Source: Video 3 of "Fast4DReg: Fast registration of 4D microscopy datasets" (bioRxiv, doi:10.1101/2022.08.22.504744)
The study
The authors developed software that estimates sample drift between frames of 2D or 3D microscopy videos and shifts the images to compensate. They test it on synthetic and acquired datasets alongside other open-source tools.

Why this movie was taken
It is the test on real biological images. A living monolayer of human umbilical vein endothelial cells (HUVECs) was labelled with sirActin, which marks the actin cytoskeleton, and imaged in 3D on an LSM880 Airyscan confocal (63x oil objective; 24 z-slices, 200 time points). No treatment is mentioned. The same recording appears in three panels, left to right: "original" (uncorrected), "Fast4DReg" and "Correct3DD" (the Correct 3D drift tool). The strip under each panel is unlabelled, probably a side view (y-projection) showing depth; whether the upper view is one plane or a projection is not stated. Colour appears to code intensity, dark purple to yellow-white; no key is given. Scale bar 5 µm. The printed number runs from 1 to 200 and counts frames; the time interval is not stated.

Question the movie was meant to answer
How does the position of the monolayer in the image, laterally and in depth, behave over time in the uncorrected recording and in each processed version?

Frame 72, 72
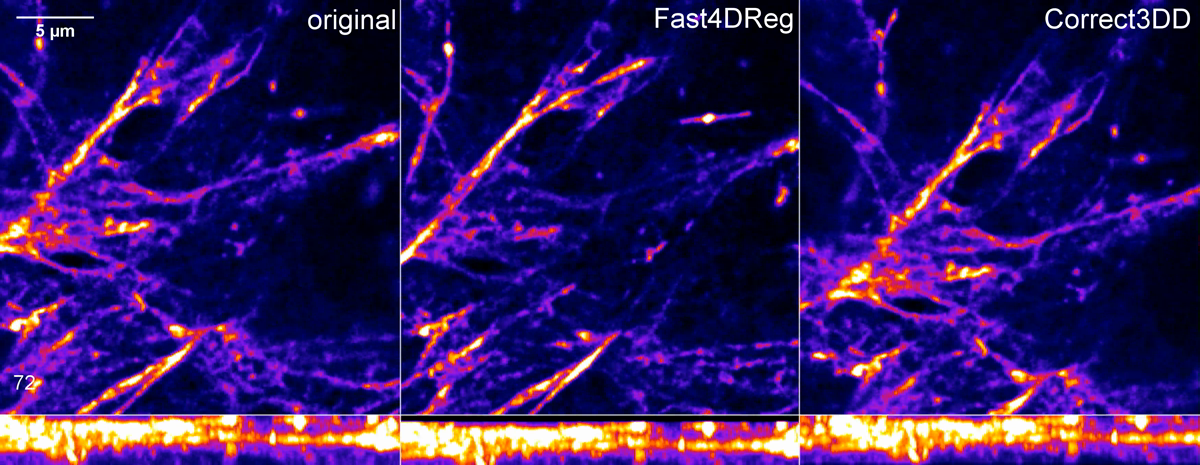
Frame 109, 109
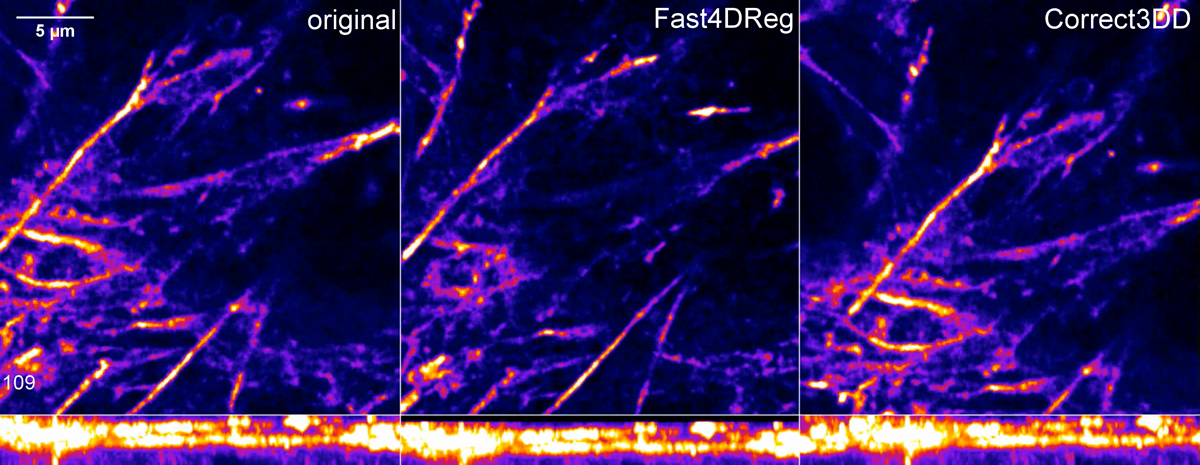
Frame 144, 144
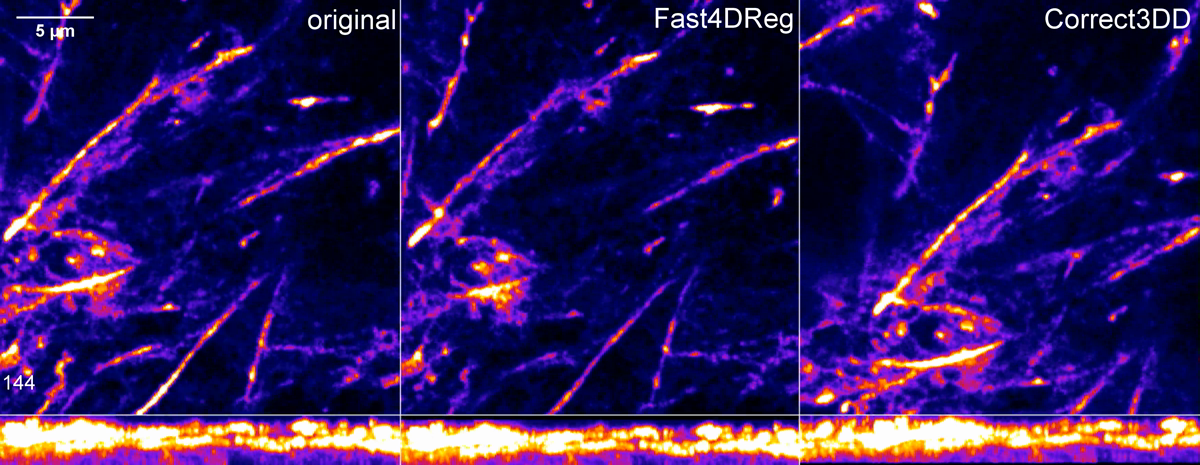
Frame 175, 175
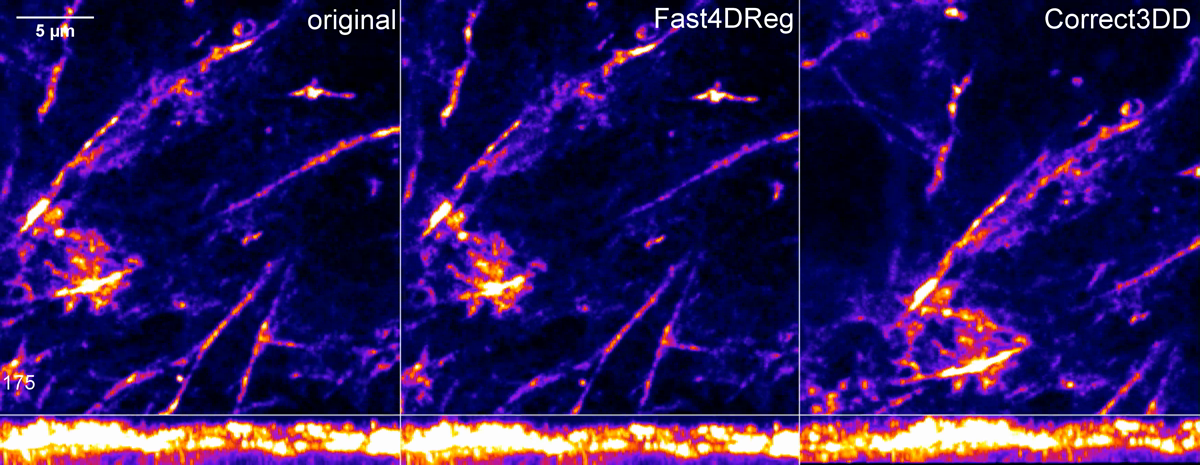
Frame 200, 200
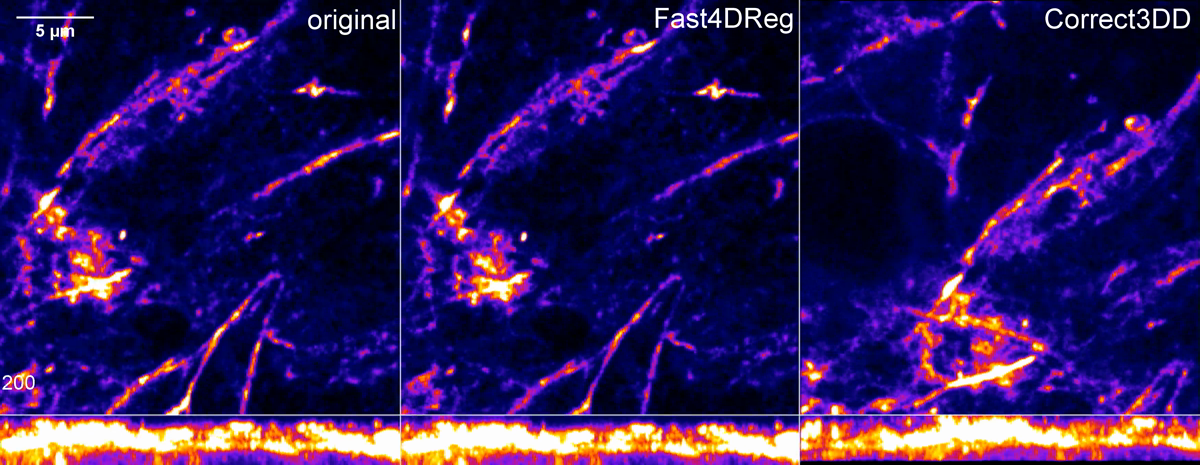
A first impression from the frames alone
The opening holds discrete actin puncta from the start, so it may be a podosome-like or ruffling structure rather than an open hole. Frames: one punctum lies inside the rim at 109, a second isolated one is present by about 137 and shifts toward the far rim by 143-165, and mesh then spreads around them. At the other level a ragged ring becomes a dense cluster over the same period. Inference: actin inside the rim means membrane or cytoplasm is present at some depth, which argues against a simple see-through tunnel. A podosome rosette, an invagination, a neighbour reaching under the gap, or patches of a closing membrane wave would fit. Known: endothelial cells can form podosome rosettes. Which level is basal is not known here.

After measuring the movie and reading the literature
Actin spots inside a rimmed endothelial opening
In one untreated patch of a blood-vessel cell layer, an eye-shaped opening edged by actin bundles comes to hold two compact actin spots, one at one imaged depth only and one that later spans both imaged depths, while actin mesh partly fills the opening.

What cannot be settled comes first. The movie has one label, actin; no frame interval was found; the raw stack was not available here. Whether the structure is a hole, thin cytoplasm or a podosome group cannot be decided, and everything below concerns one opening with two spots in one movie.

The microscope stage stepped up and down about every six frames, so the uncorrected panel repeatedly scans the layer in depth. Re-sorting the panels by side-strip offset gives a coarse depth series. Around frames 99-106 actin mesh reorganises into an eye-shaped opening, about 8 by 3 um, edged by two bundles.

The puncta are real, but not all 'from the start'. Punctum A is a visible patch at 106-117, yet beats the strict background test in 0 of 12 frames; it does so in 6 of 6 frames at 130-135 and belongs mainly to the rim-bundle level. Punctum B passes at that level in 0 of 30 frames from 106 to 135 and in 24 of 24 from 136 to 159. At the opposite level a spot at B's position passes in 10 of 12 frames at 106-117. The uncorrected panel alone shows the same order, with no narrowing of plane separation at that time. Three findings weaken the idea of one growing column: the low-level spot is found in only 5 of 12 frames at 118-129; a second low-level spot nearby has no later partner; and the planes converge after about 150, so equal brightness at both levels then is less secure.

Meanwhile the other level's ragged ring becomes a dense spiky cluster, and mesh spreads from one end around B. The opening is only partly filled by frame 200. This resembles known refilling of endothelial openings by lamellipodia, best matched by a HUVEC gap after thrombin, and seen at tunnels after toxin or Rho-kinase inhibition; spontaneous gaps are covered in review. A podosome is possible by size, but two spots without a ring are poor evidence. Actin inside the rim is compatible with cytoplasm there, but blur is not excluded.

The source text searches and Figures 1 and 3 do not report it. Videos 1 and 2 are synthetic and cannot test it. I rate it a new case of a known kind. Reslicing the Zenodo stack through B at frames 118-136 would test the column; a membrane dye with extracellular dextran would test whether the opening is a hole.

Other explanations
1. Podosome-like cores or a small rosette (about 20%). For: B about 0.5 um wide, compact, present at both levels from 136; published podosomes are 0.5-1 um wide, 0.2-5 um high. Against: 2 spots only, no repeated-core ring, A is not at B's first level; no marker.
2. Fully open intercellular or transcellular hole, with puncta on its wall, retraction fibres or debris (about 15%). For: a dark area remains; SiR-actin cannot tell a hole from thin cytoplasm (interior median 9-15 against panel median 13-16). Against: at 136-142 both spots stand away from the bundles in the imaged planes.
3. Neighbouring cell underneath, invagination or dorsal ruffle (about 12%): not excluded.
4. Drift-correction or plane-change artefact for B's arrival at the high level (about 3%). Against: original-only frames reproduce it and separation did not narrow then. For: planes do converge later and the rod bleeds through more over time, so 'equally bright at both levels' after 148 is less secure. Saturation above about 250 also limits that comparison.

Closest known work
Nearest opened: PMC4320108: GFP-actin HUVEC; a transient tricellular opening after thrombin is filled by local lamellipodia. Same: HUVEC opening refilled by protrusive actin. Differs: thrombin, no depth comparison. Left as new: only the two interior spots and their depths in one untreated opening.
PMC5490010 (opened): HUVEC tunnels with actin cable, closed by Arp2/3 membrane waves; toxin-treated. Interior puncta not mentioned in passages read.
PMC8185649 (opened): WAVE complex at closing HUVEC tunnels under Y27632; same limit on passages read.
PMC7815704 (opened): review; junction lamellipodia close mediator-induced or spontaneous gaps; cites Martinelli 2013. Martinelli (PMC3639391) could not be opened, so ventral-lamellipodia closure was not checked for puncta.
PMC4737874 (opened): basolateral F-actin rings at leukocyte pores, about 4 x 6 um; no leukocyte described here.
PMC5765046 (opened): podosome sizes; rosettes 5-20 um.
PMC6858452 (abstract only): podosome core architecture.

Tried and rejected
Plane shift as the cause of B's arrival at the high level: not supported (original-only frames, separation, rod at 124-141), but convergence later in the movie is real. Noise: B rejected as noise from 136 (24 of 24 frames above null) and A at 130-135 (6 of 6); not rejected for A at 106-117 or for B's high level at 130-135 (0 of 12, 0 of 6). The null region includes fibres, so it is strict. Interior brightness as proof of cytoplasm: inconclusive. Tracking B as one object through 118-129: failed. Ten literature searches (titles and abstracts, open papers) showed no interior column, which is weak evidence of absence.

